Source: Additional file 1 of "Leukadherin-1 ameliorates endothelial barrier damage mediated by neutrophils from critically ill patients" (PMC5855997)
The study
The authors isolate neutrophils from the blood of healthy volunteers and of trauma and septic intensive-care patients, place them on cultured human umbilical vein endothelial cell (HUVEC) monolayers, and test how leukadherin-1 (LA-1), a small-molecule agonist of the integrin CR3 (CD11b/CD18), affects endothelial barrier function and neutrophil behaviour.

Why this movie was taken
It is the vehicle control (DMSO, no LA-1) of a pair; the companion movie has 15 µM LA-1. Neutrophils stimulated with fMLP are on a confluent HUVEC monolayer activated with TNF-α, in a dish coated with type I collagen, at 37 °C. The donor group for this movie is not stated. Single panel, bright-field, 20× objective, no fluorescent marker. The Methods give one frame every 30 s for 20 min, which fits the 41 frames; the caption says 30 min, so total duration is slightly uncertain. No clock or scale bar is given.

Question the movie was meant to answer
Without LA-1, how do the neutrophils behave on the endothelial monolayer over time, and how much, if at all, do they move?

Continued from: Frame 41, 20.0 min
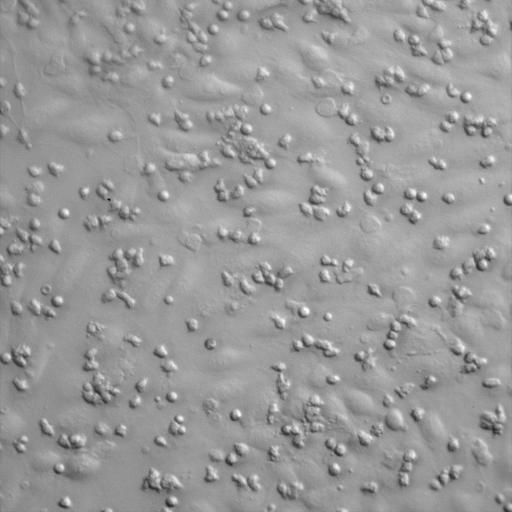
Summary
TNF-α-activated endothelium offers adhesion molecules, and fMLP polarises neutrophils and activates their β2 integrins; from other work, crawling depends on repeatedly making and releasing those bonds. Here, many neutrophils are already moving by 0.5 min. Across the field they then spread together, losing about a sixth of their relief between 0.5 and 1.0 min and regaining part of it by 2.0, probably an early response to fMLP. They crawl without shared direction to 20.0 min. Some round cells barely move and a few probably drift. Spreading has two outcomes. Some cells contract again, one by 4.0 min. Others stay flat: a disc beside a short row flattens by 6.0 min and is still there at 20.0, shifted by about one cell width, and a cell that looks like a long-stationary round one is flat from 8.0 min. Most clusters form and dissolve, but one in the lower left keeps its place from 3.5 min to the end. Near the left edge, a flat neutrophil is stretched to about four cell diameters by a tail whose tip stays fixed for ten minutes. The endothelial mounds hold their form. No obvious gap opens, but faint borders mean small gaps could be missed.

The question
The movie answers the question well for motility. Without LA-1, well-separated neutrophils typically move about 0.4 of a cell diameter per frame, and between a fifth and two fifths hardly move. With a 10 µm cell and 30 s frames this is roughly 8 µm/min, with faster movers at 10–20 µm/min; if the movie lasts 30 min, speeds are a third lower. Steps have no net direction. Detected neutrophils are about as numerous at the end as at the start, so there is no large net loss by crossing or detachment, although cells can enter and leave the field. In the companion LA-1 movie, most cells become round and nearly stationary, about three quarters hardly moving per frame late on, but that field holds about twice as many cells and is a single example. Crossing is not demonstrated: flat cells may lie above or beneath the sheet. Barrier function is not measured, and CR3's role needs integrin-specific tests.

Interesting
1. Long-lived flat neutrophils. One disc stays flat and nearly in place for about 14 min (6.0–20.0 min) while raised neighbours pass over it and leave. It may have crossed or be firmly spread. I am confident of its persistence, unsure of its position. Confocal imaging with labelled neutrophils and VE-cadherin would decide.

2. Stable and changing clusters. Crowding rises over the movie, but only from below to about the level of random placement, and most groups break up. The lower-left cluster persists for over 16 min, and another group sits on a spreading granular patch above centre from about 15 min. Brief LTB4 signalling, β2-mediated contact or an injured cell could hold them. Confidence is good for persistence, low for cause. A death marker and blockade of BLT1 or CD18 would test it.

3. An anchored rear. The left-edge neutrophil shows what failed release looks like without LA-1. In mouse vessels, neutrophils elongate when the uropod is slow to detach after crossing (PMC10431918), so this cell may be partly beneath the sheet; that is a guess. Imaging active CD11b at the tail tip would test whether CR3 holds it.

